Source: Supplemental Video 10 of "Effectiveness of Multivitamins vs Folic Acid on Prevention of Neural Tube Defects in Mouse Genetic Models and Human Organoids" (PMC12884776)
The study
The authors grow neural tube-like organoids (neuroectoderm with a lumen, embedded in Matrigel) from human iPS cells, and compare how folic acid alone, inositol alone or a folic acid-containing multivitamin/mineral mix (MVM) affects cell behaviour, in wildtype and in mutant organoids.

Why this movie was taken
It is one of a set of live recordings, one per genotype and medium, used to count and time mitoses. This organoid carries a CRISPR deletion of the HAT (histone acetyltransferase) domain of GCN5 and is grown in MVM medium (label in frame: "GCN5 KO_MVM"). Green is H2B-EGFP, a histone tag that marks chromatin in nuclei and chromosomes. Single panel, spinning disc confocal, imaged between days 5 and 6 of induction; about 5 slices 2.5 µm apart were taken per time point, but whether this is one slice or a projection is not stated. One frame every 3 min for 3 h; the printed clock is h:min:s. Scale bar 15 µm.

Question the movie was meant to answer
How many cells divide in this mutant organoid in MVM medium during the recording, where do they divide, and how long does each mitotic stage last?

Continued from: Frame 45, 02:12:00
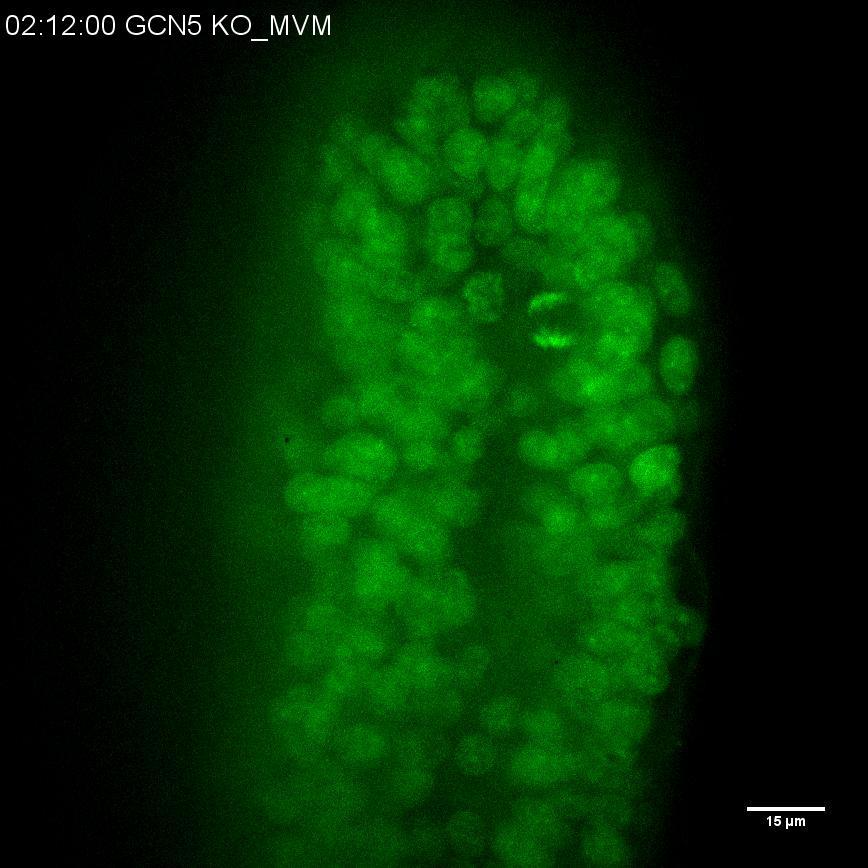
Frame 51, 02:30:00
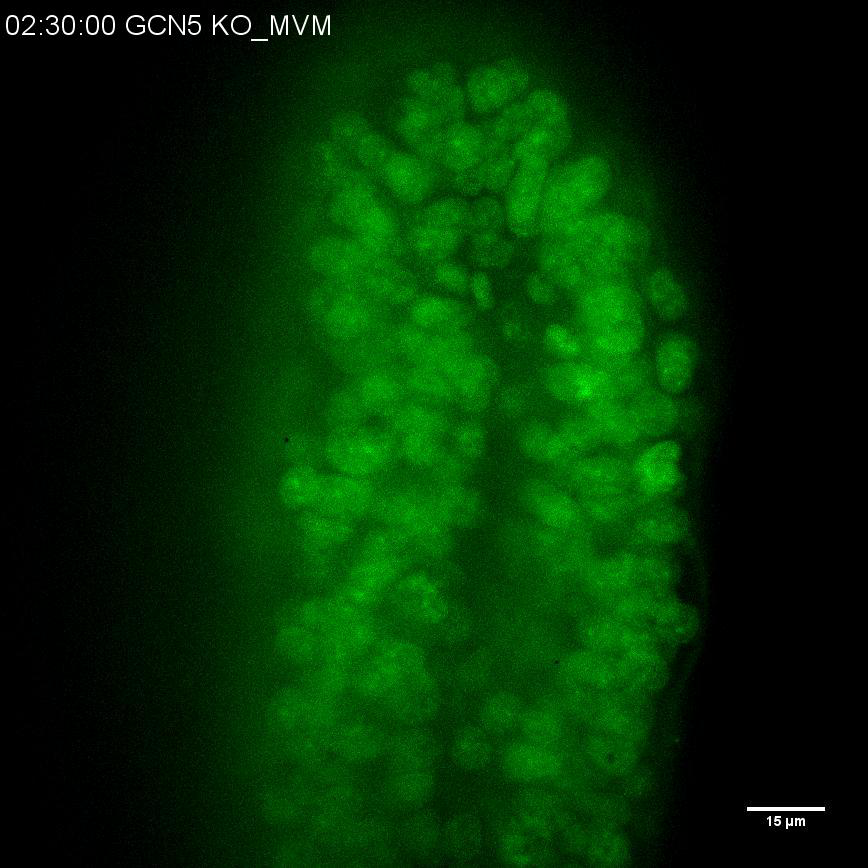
Two neighbouring progenitors at the lumen's tip now leave mitosis almost together. The planar division runs through anaphase quickly: its sister sets reach about 12 µm apart by 135 min, then pivot and draw back to about 9 µm by 141 min. Both stay compact until roughly 147 min and are dim and rounded by 150 min, which fits telophase decondensation, although focus drift may add to the dimming.

The progenitor across the lumen splits its ring into two ragged sets about 9 µm apart by 135 min, so the ring was probably a tilted metaphase. Its sisters lie across the lumen's long axis, one deeper in the wall, suggesting an oblique division, though the wall curves here. By 150 min they are small, smooth and about 6 µm apart.

New cells enter as these leave. Farther down that wall, a nucleus near the lumen develops coarse chromatin clumps from about 144 min, and on the opposite side, near the limit of view, another forms irregular clumps over the same minutes. At the tip, a faint clump appears in the lumen strip at 147-150 min, possibly a third mitosis coming into focus.

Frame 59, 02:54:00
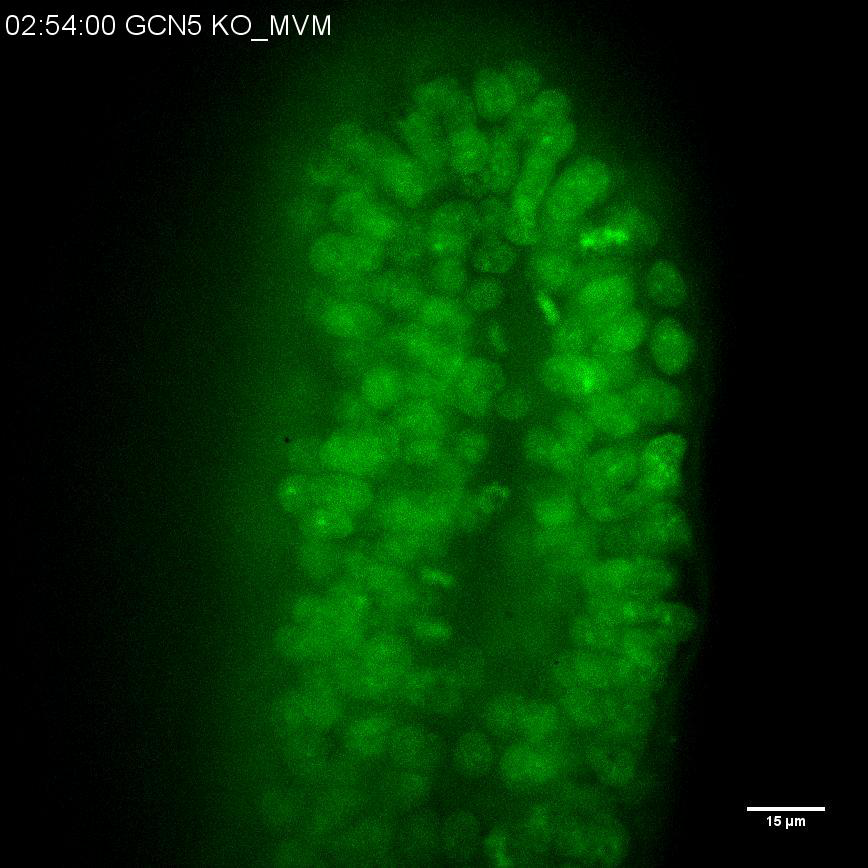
A second cluster of mitoses is under way, and three progenitors pass into anaphase within minutes of each other. Farther down the lumen, the cell with clumped chromatin forms a plate about 10 µm long by 159 min and holds it through 168 min. It opens into a ring at 171 min, probably sisters starting to part, and they are about 10 µm apart along the lumen by 174 min, a planar division after roughly 9-15 min of metaphase. Across the lumen, near the limit of view, the other clumped cell keeps almost the same schedule: a plate at 159 min, a face-on disc at 162 min, a plate again at 165-168 min, and sisters about 10 µm apart by 174 min. The disc shows how far a spindle can turn within 3 min.

Near the lumen's tip, the faint clump is a narrow band at 156 min, ragged until 165 min, and begins to split by 168 min, reaching about 11 µm by 171 min. Its sisters part across the strip, which could still be planar if this cell lines the lumen's curved end.

In the outer half of the wall, coarse chromosomes sharpen from 165 min into a ragged plate by 174 min. This suggests a non-apical mitosis, unless the apical surface curves out of plane here. A small irregular chromatin clump beside the lumen is unresolved.

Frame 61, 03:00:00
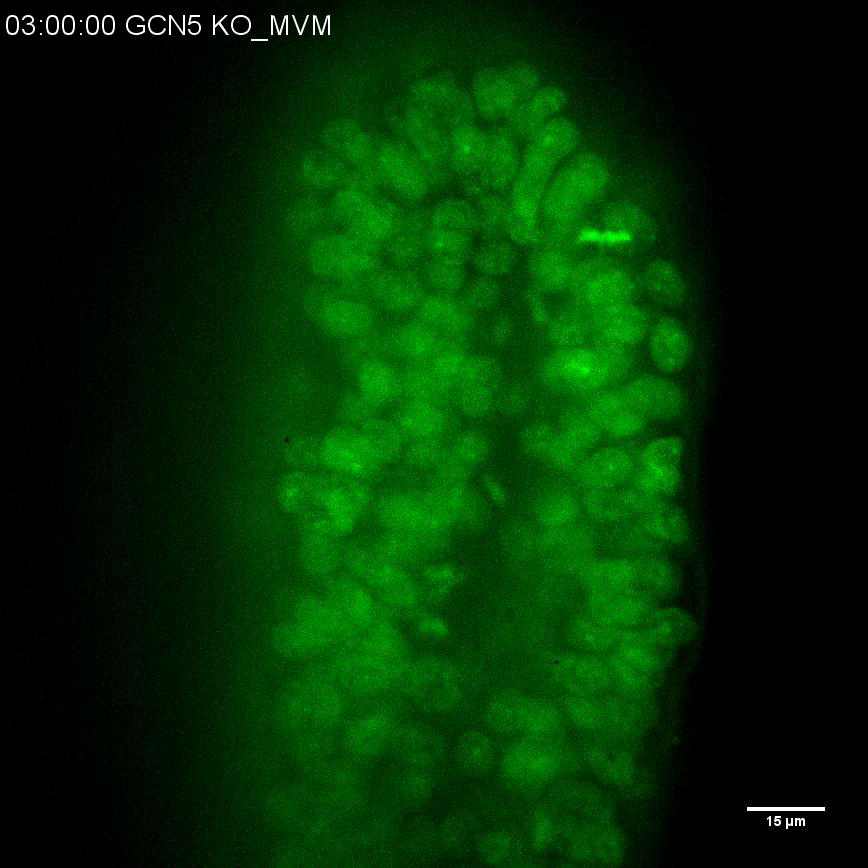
The organoid ends the recording still proliferating, with progenitors at several mitotic stages. In the outer half of the wall, the late-congressing cell brings its last chromosomes into line: its slightly ragged plate at 177 min is a straight, compact bar about 11 µm long by 180 min, a true metaphase. It remains unsplit, so its metaphase cannot be fully timed. The plate's position, nearly 20 µm from the visible lumen and about 10 µm from the outer edge, remains unexplained.

Beside the lumen, the unresolved clump goes from an open hook at 177 min to a short oblique bar by 180 min. Ordered compaction argues against a dying cell, but the bar is only about 6 µm long against 10-11 µm for the plates, so it could be a partly focused plate or one sister set.

The earlier anaphases are winding down. Near the tip, both sister sets are compact at 177 min but dim and blurred by 180 min, probably early telophase with some focus change. The lower pair stays about 10 µm apart and compact; a faint loop beside one sister could be trailing chromatin or a neighbour. Across the lumen, the third pair reaches about 11 µm at 177 min and draws back to about 9 µm by 180 min, one set already dimming.

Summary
This organoid is a pseudostratified neuroepithelium in which most progenitors divide beside the lumen, probably after their nuclei migrate there. H2B-EGFP shows unsynchronised mitoses throughout. Three divisions occupy the first 18 min, one at the lumen's tip and two farther down. A progenitor midway along the lumen rocked its metaphase spindle and separated its sisters by 33 min. A group entered mitosis from about 36 to 54 min and reached anaphase by about 66-72, 78 (probable), 81 and 84 min. Two neighbours near the rounded end followed by 132 and 135 min, and three more cells by 168-174 min. Chromosomes condensed, gathered into plates and split without a clear lasting bridge. Sister sets reached roughly 9-13 µm apart, and several then pivoted and drew back before dimming into small, rounded nuclei, consistent with decondensation. At 180 min one cell in the outer wall held an unsplit metaphase plate. The wall kept its overall organisation, with no clear mitotic arrest or death.

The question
The movie answers partly. I count twelve divisions with both sister sets seen: by about 9, 12, 12-18, 33, 66-72, 81, 84, 132, 135, 168-171, 174 and 174 min. Four more are probable: a cell that drifted to the lumen (about 30 min), a tilted one with one sister in view (about 78 min), one near the limit of view (9-27 min) and one near the basal edge (about 63 min). A thick bar at 24 min, a short bar in the lumen at 63-69 min and a clump at 171-180 min stay unresolved. The twelve lay at or near the lumen; the basal-edge cell and the 180-min metaphase did not. Prometaphase lasted roughly 9-15 min in several cells but up to about 30 min in tilted ones, where alignment is hard to see; metaphase lasted from under 6 to about 20 min. Sister separation took about 3-6 min, and decondensation finished roughly 10-20 min after anaphase onset. Prophase is poorly timed, cytokinesis is unlabelled, counts depend on the thin focal slice, and no MVM or GCN5 effect can be inferred from one organoid.

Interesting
1. Congression speed did not set anaphase timing. Eight cells, three of them less certain, went from clumped chromatin or prometaphase to anaphase in roughly 27-39 min, seven within about 27-30 min, although one aligned quickly (102-132 min) and another lagged (36 to about 66-72 min). A minimum mitotic timer could contribute. Confidence is moderate at best, because start points differ and one cell looked faster (about 21-24 min); time envelope breakdown with a nuclear reporter, then inhibit the checkpoint kinase Mps1.

2. Two mitotic figures formed in the outer half of the wall, nearly 20 µm from the lumen: a cell condensing from 24 min whose chromatin became a bar by 63 min and a smooth nucleus by 78 min, and a metaphase at 174-180 min. They could be non-apical progenitors or failed nuclear migration. In zebrafish spinal cord, non-apical progenitors lose apical contact before mitosis and make two neurons [PMC5356445]. The second metaphase is certain, its position only moderately so, since the lumen may curve out of plane. Three-dimensional imaging with ZO-1 and a membrane label, then HuC/D staining and wildtype comparison, would test this.

3. Sister chromatin pivoted and drew back from about 12-13 to 8-9 µm (36-42 and 135-141 min). Cleavage-furrow closure or compression by neighbours could do this. Confidence in the movement is moderate, since tilt shortens apparent distance. Label membrane and myosin, image in three dimensions and perturb contractility after anaphase onset.

